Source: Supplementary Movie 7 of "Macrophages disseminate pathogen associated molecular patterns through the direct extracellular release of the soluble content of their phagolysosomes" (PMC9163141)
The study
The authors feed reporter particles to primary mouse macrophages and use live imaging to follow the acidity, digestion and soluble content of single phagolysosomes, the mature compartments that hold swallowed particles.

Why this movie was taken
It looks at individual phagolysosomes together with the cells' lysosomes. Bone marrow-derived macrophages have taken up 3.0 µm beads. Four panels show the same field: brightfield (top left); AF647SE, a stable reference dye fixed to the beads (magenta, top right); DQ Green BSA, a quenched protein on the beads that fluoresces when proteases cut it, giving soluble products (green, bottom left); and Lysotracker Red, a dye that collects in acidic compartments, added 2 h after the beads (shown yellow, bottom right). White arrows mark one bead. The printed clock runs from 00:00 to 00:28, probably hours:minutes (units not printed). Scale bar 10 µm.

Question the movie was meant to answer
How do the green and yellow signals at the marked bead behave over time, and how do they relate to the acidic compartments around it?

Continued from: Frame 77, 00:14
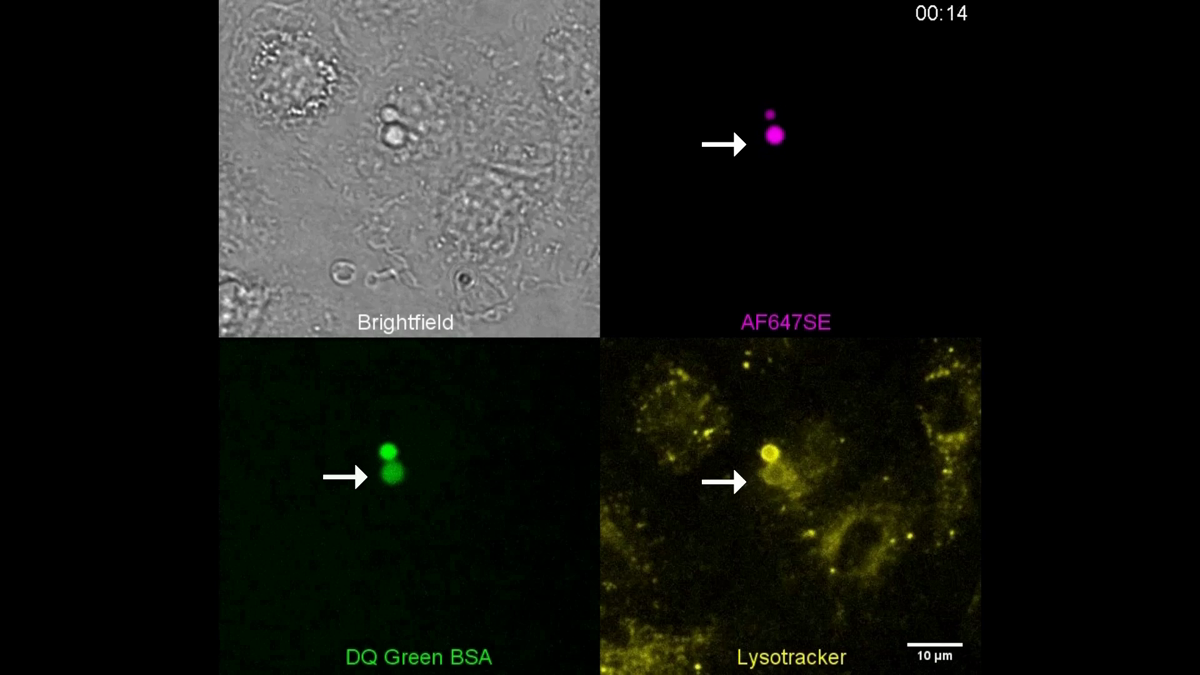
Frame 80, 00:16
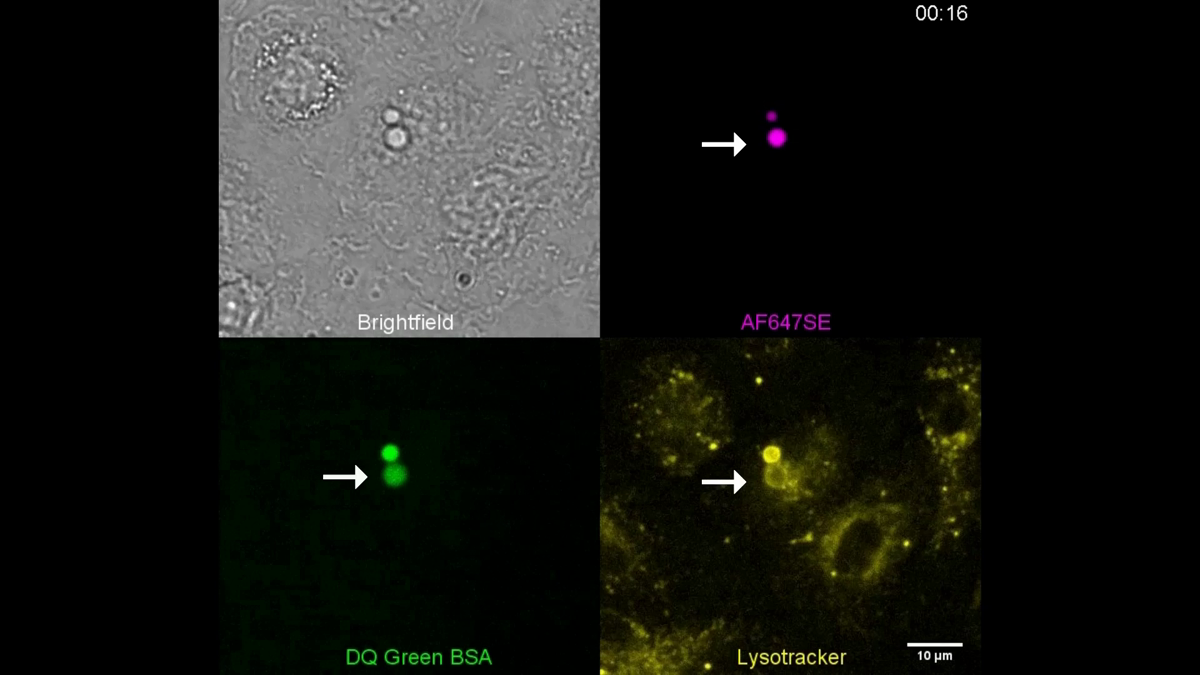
The marked phagolysosome remains depleted, and the loss looks like a single step rather than the start of a steady leak, although only two time points yet show it. DQ Green on the bead stays near the reduced level reached at 00:14, which fits bead-bound substrate remaining after soluble fragments left. The smaller neighbour keeps its bright DQ Green and acidic signal, so whatever opened the marked compartment did not affect the host cell's phagolysosomes generally.

A thin Lysotracker outline is now clearer around the marked bead, at about half its earlier strength above the surrounding haze. If acid is held there, the membrane has probably resealed. Lysotracker has risen by a similar small fraction in the other macrophages, however, so the outline does not yet show that V-ATPase is restoring acid.

Beside it, the smooth acidic tongue has become more granular, with small puncta near the rim. These lysosomes could supply membrane, pumps and proteases by fusing, but no fusion is resolved. They still carry no visible DQ Green, so they have not detectably received the lost product.

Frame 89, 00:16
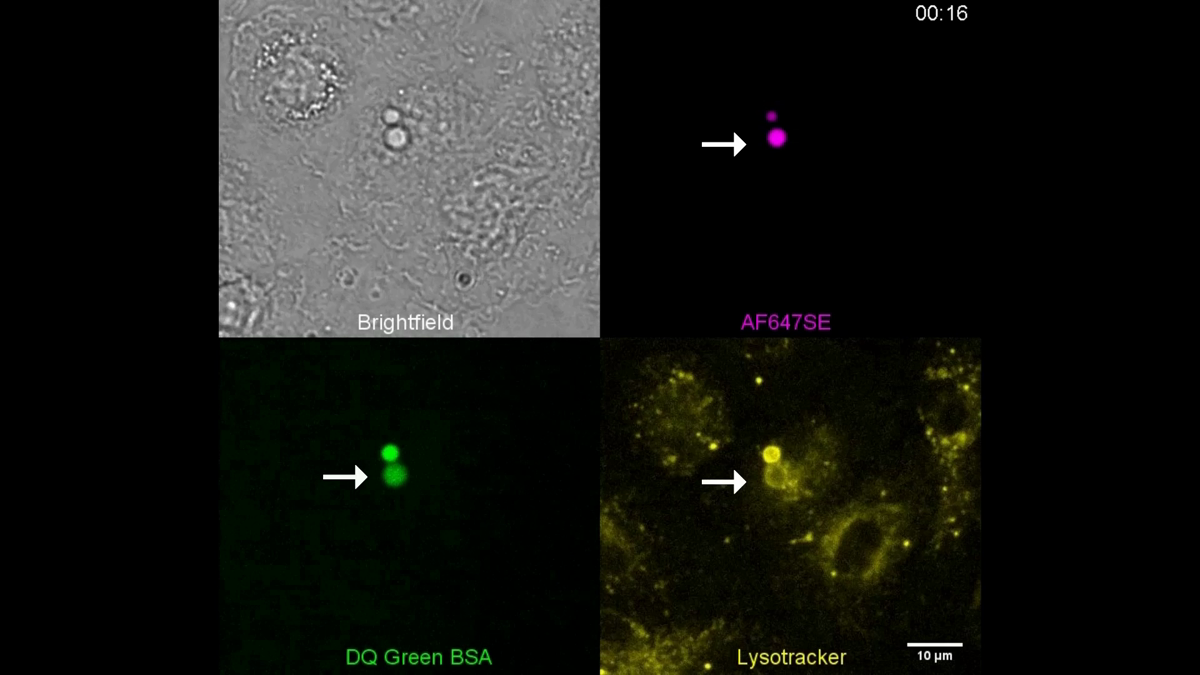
The marked phagolysosome shows no new behaviour: the clock still reads 00:16, and the beads, lysosomes and cell outlines match, so this is almost certainly the same recorded time point held on screen. The dimmed DQ Green and weak Lysotracker outline therefore add nothing about how long the compartment stays depleted, or whether its membrane has resealed and V-ATPase is rebuilding the acid.

Only two recorded times, 00:14 and 00:16, follow the loss so far, so a slow residual leak remains possible. Resealing and renewed acidification would make the Lysotracker rim brighten faster than the other cells' lysosomes while DQ Green stays steady; a rim that stays faint would suggest a membrane still leaking protons or short of working pumps.

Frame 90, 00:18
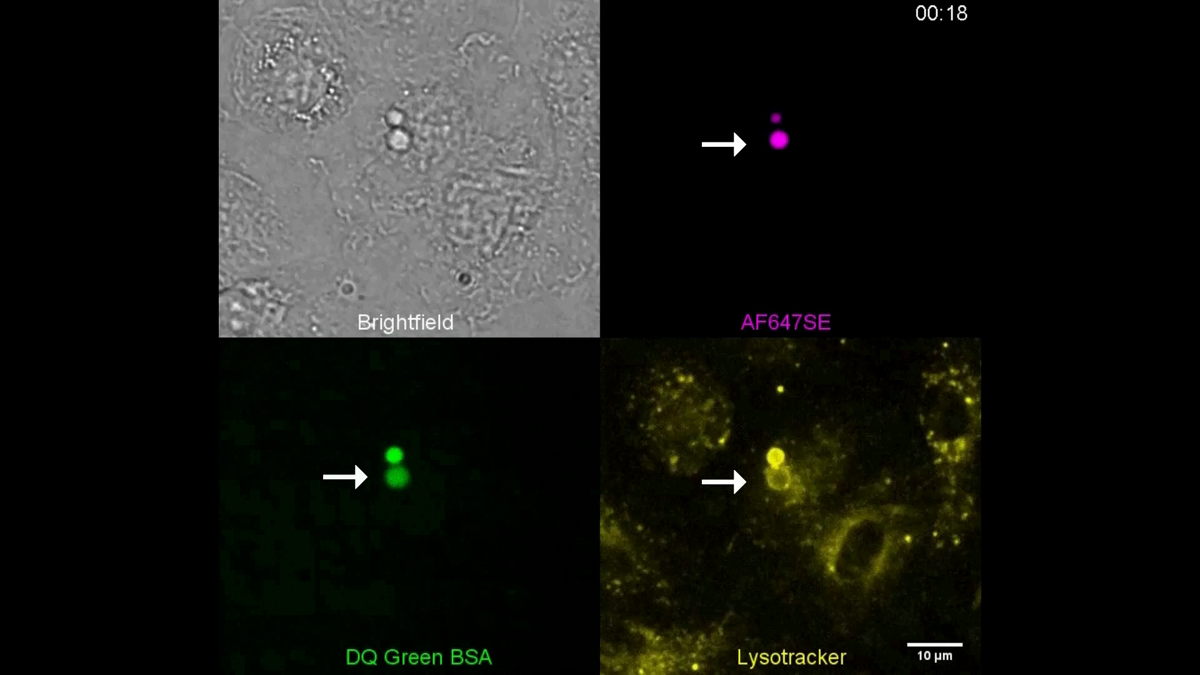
The marked phagolysosome may have resealed, but it is not yet measurably regaining acid. Its Lysotracker outline is now a complete ring, including the side away from the lysosome patch, as expected if some acid is held around the bead. The ring is still only about half as strong as before the loss, and its slight brightening since 00:16 is no larger than the rise of Lysotracker in the other macrophages. The smaller bead is also brightening, as it has done at nearly every step since the start, which points to continued dye loading.

DQ Green on the marked bead stays near its reduced level, which makes a continuing large leak less likely. Slow loss could still be offset by fresh cleavage of remaining bead-bound substrate.

The acidic patch beside the bead has become less granular, and a small bright point sits on the rim. Lysosomes may be fusing and supplying pumps and proteases, but dispersal would look similar. The patch still carries no distinct DQ Green signal.

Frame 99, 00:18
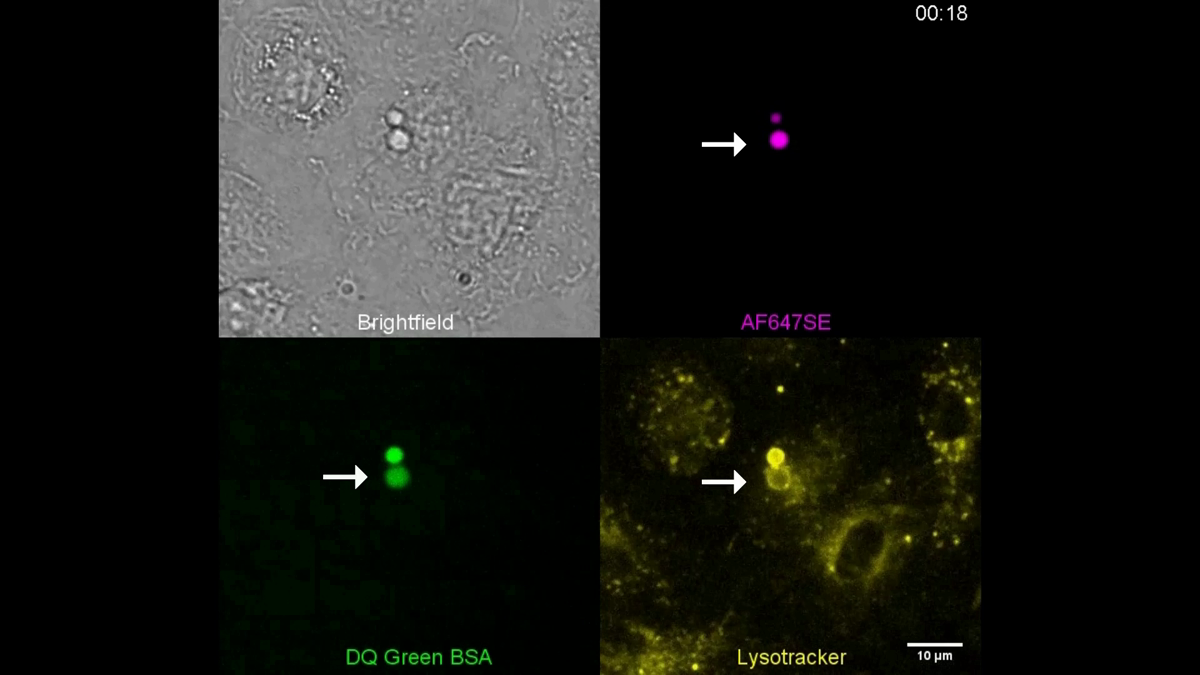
The phagolysosome shows no new behaviour here: the clock still reads 00:18, and the beads, cells and Lysotracker-positive puncta match, so this is almost certainly the same recorded time point held on screen. The complete acidic ring, the reduced DQ Green and the small bright point on the rim therefore remain single observations, and do not show that acid is recovering. The host cell carries no DQ Green above the background elsewhere, so no escaped product is detectable.

Acidic lysosomes pressed around the bead could also draw part of a ring at this resolution while the lumen stayed neutral. If V-ATPase is refilling the compartment, the ring should later brighten evenly and faster than the other acidic compartments, whereas docked lysosomes should leave it patchy and changing as they come and go.

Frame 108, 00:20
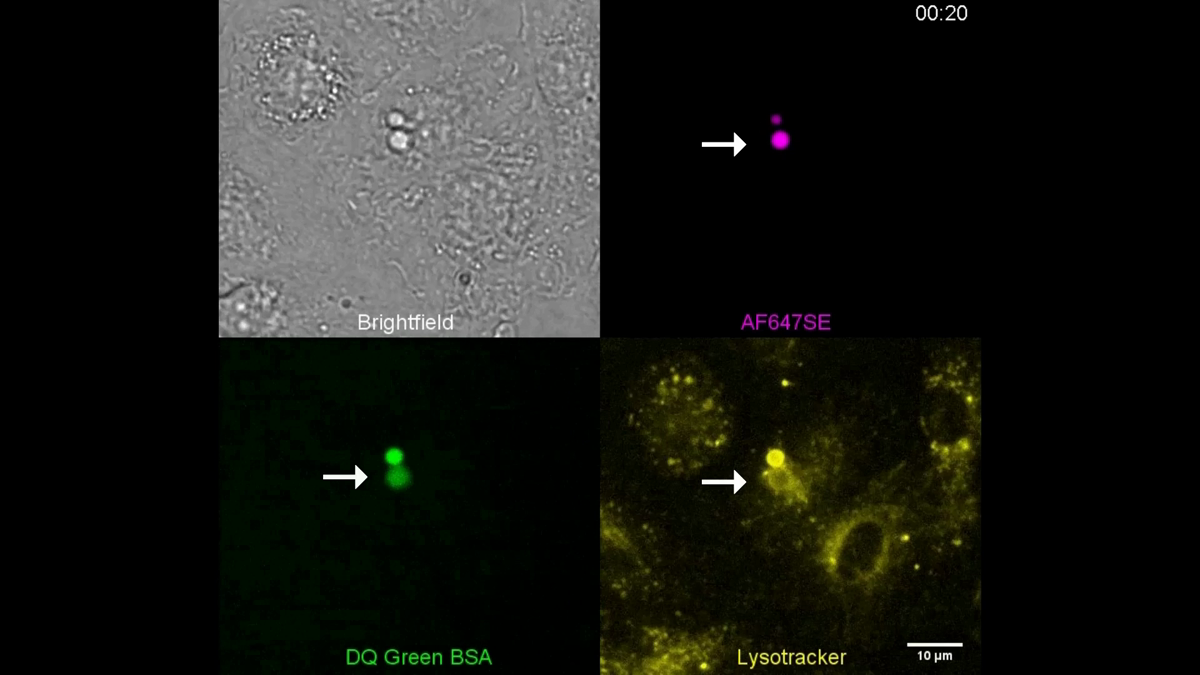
The marked phagolysosome has not continued to regain acid; instead, the lysosomes beside it have gathered again. The Lysotracker ring of 00:18 has blurred into weak signal over the bead, slightly dimmer on the side away from the lysosomes although other macrophages' Lysotracker has risen by about a tenth. On the other side it merges with a wedge of acidic material that reaches into the host cell, much as at 00:08, and a small bright punctum sits at the rim near the neighbouring bead. This patchy pattern favours lysosomes pressed against the bead as the source of part of the signal. AF647SE shows the bead as sharp as before, so a large focus shift is unlikely, and a compartment that is still leaky or poorly acidified remains possible.

DQ Green on the marked bead dips by about a tenth while the smaller bead's saturated signal stays level, so a little more product may have left, but there is no second steep loss. The wedge may bring lysosomes that could fuse and restore pumps and proteases, or be a drawn-out part of the compartment itself, but it carries no distinct DQ Green, so no content exchange is detectable.

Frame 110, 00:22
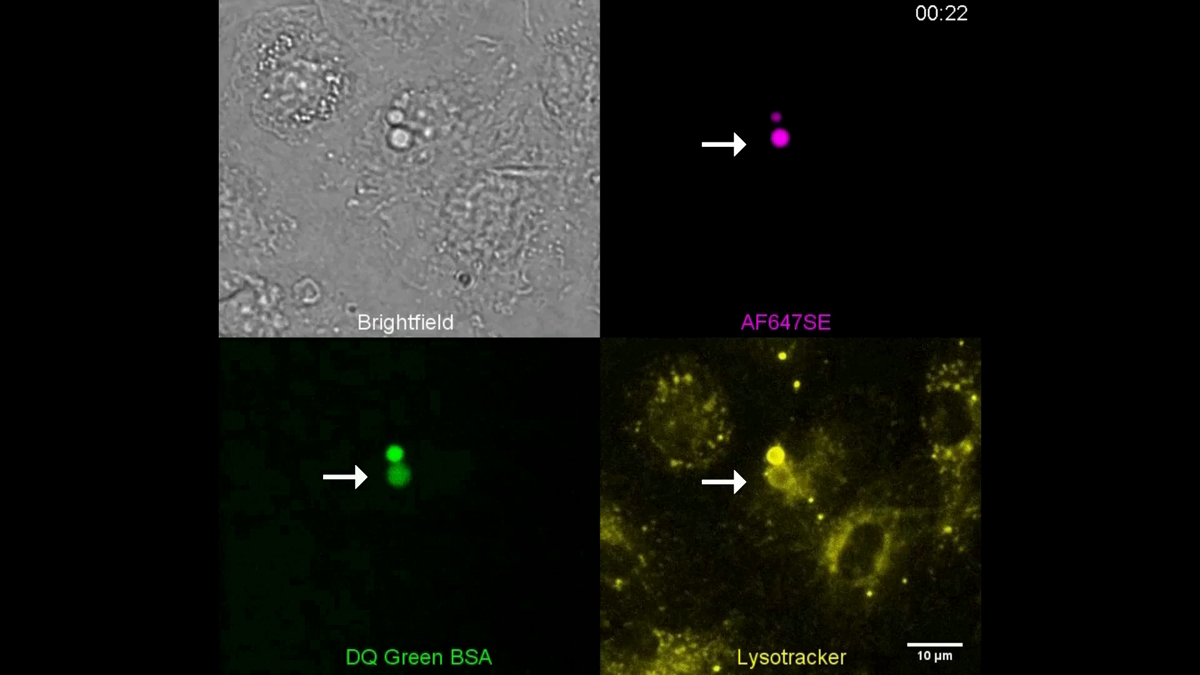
The marked phagolysosome remains depleted, with only a faint Lysotracker ring. The ring includes the side facing away from the lysosome patch, which is easier to explain by some acid held around the bead than by docked lysosomes alone. It barely stands out from the signal over the bead, however, and its small gain since 00:20 is no larger than the rise in other macrophages, so V-ATPase is not visibly making up the lost acid. DQ Green stays near its reduced level, with no sign of renewed bulk loss or product build-up.

The wedge beside the bead has become more diffuse, and two bright acidic puncta now lie beyond its tip, toward the neighbouring macrophage. They may be lysosomes leaving the cluster or vesicles budded from it, but similar bright puncta shift position elsewhere in the field, so ordinary lysosome traffic is enough to explain them. Neither carries detectable DQ Green.

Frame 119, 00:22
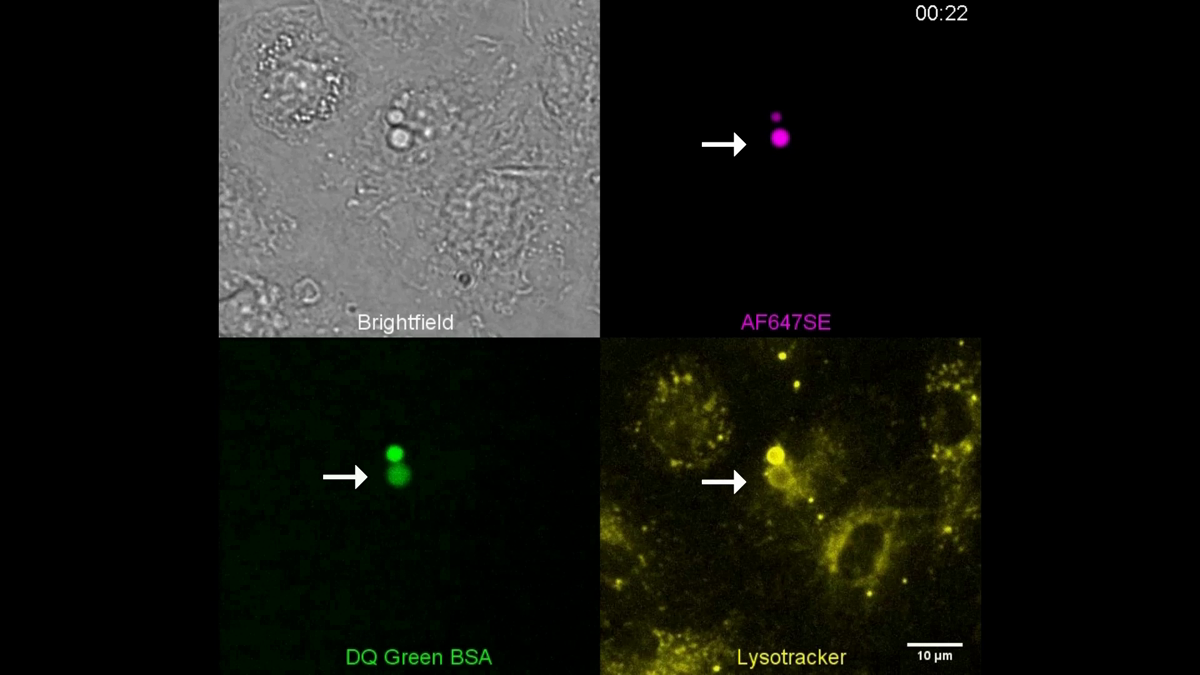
The phagolysosome shows no new behaviour here: the clock still reads 00:22, and the beads, lysosomes and cell outlines match, so this is almost certainly the same recorded time point held on screen. The faint Lysotracker ring and reduced DQ Green therefore add nothing about whether acid is recovering, and the two puncta beyond the wedge cannot be traced to an origin. Only the faint DQ Green background changes, which is video compression and not escaping product.

The weak ring need not mean that the fluid left around the bead is neutral. Lysotracker accumulates according to both pH and the volume of acidic fluid, so a resealed membrane lying tightly against the bead could look dim even if the thin remaining lumen were fairly acidic. Later brightening could then reflect V-ATPase pumping, fluid and membrane delivered by fusing lysosomes, or both.

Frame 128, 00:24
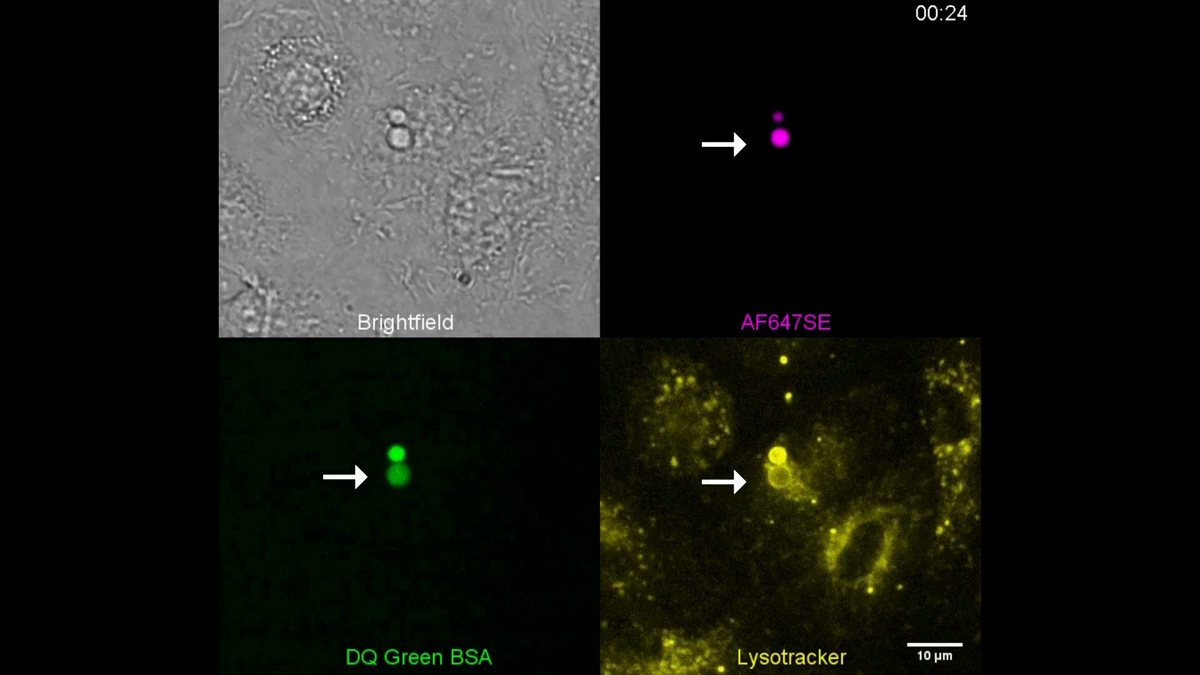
The marked phagolysosome now makes its first good case for having resealed and begun to regain acid. Its Lysotracker ring is continuous and clearer than at 00:22, including on the side away from the lysosome patch. There it has gained about a quarter above the surrounding haze, roughly twice the rise in the other macrophages, so dye loading alone does not explain it. AF647SE shows the bead no sharper than before, which argues against focus. V-ATPase pumping in the thin space around the bead would produce such a ring, and lysosomes fusing with it could add acid, membrane and pumps.

DQ Green stays near its reduced level, so returning acid has not yet produced a visible new pool of cleaved product; the remaining substrate may be limited, or proteolysis slow.

The diffuse wedge has drawn into a narrower, streaked taper with an acidic punctum at its tip. Lysosomes lined up along microtubules could produce this, as could a tubule from the phagolysosome. Without detectable DQ Green there, the taper shows no sign of carrying digestion products, and neither fusion nor budding is resolved.

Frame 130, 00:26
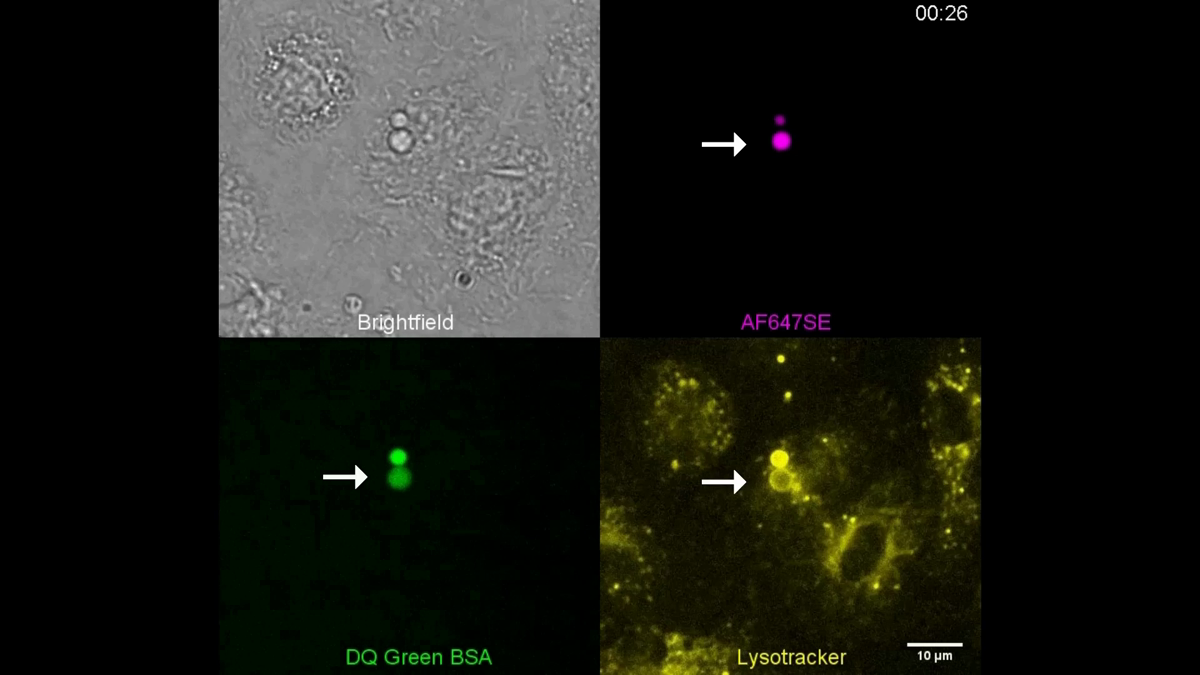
The marked phagolysosome is holding the acid it regained. Its Lysotracker ring remains continuous, and although it looks slightly brighter than at 00:24, the haze around it has brightened as much, so no further gain is measurable. Above that haze it stands at about two-thirds of its strength before the loss. A resealed membrane with working V-ATPase fits this best.

The streaked taper has shortened and broken up into a compact, brighter acidic clump against the rim and one or two puncta just beyond it. A row of lysosomes regrouping at the bead would do this. A tubule from the phagolysosome could also pull back or fragment into such a chain, but no scission is resolved. The clump is well placed to deliver pumps and proteases by fusion.

DQ Green on the bead stays near its reduced level and is absent from the puncta, so neither renewed product build-up nor export through them is detectable.

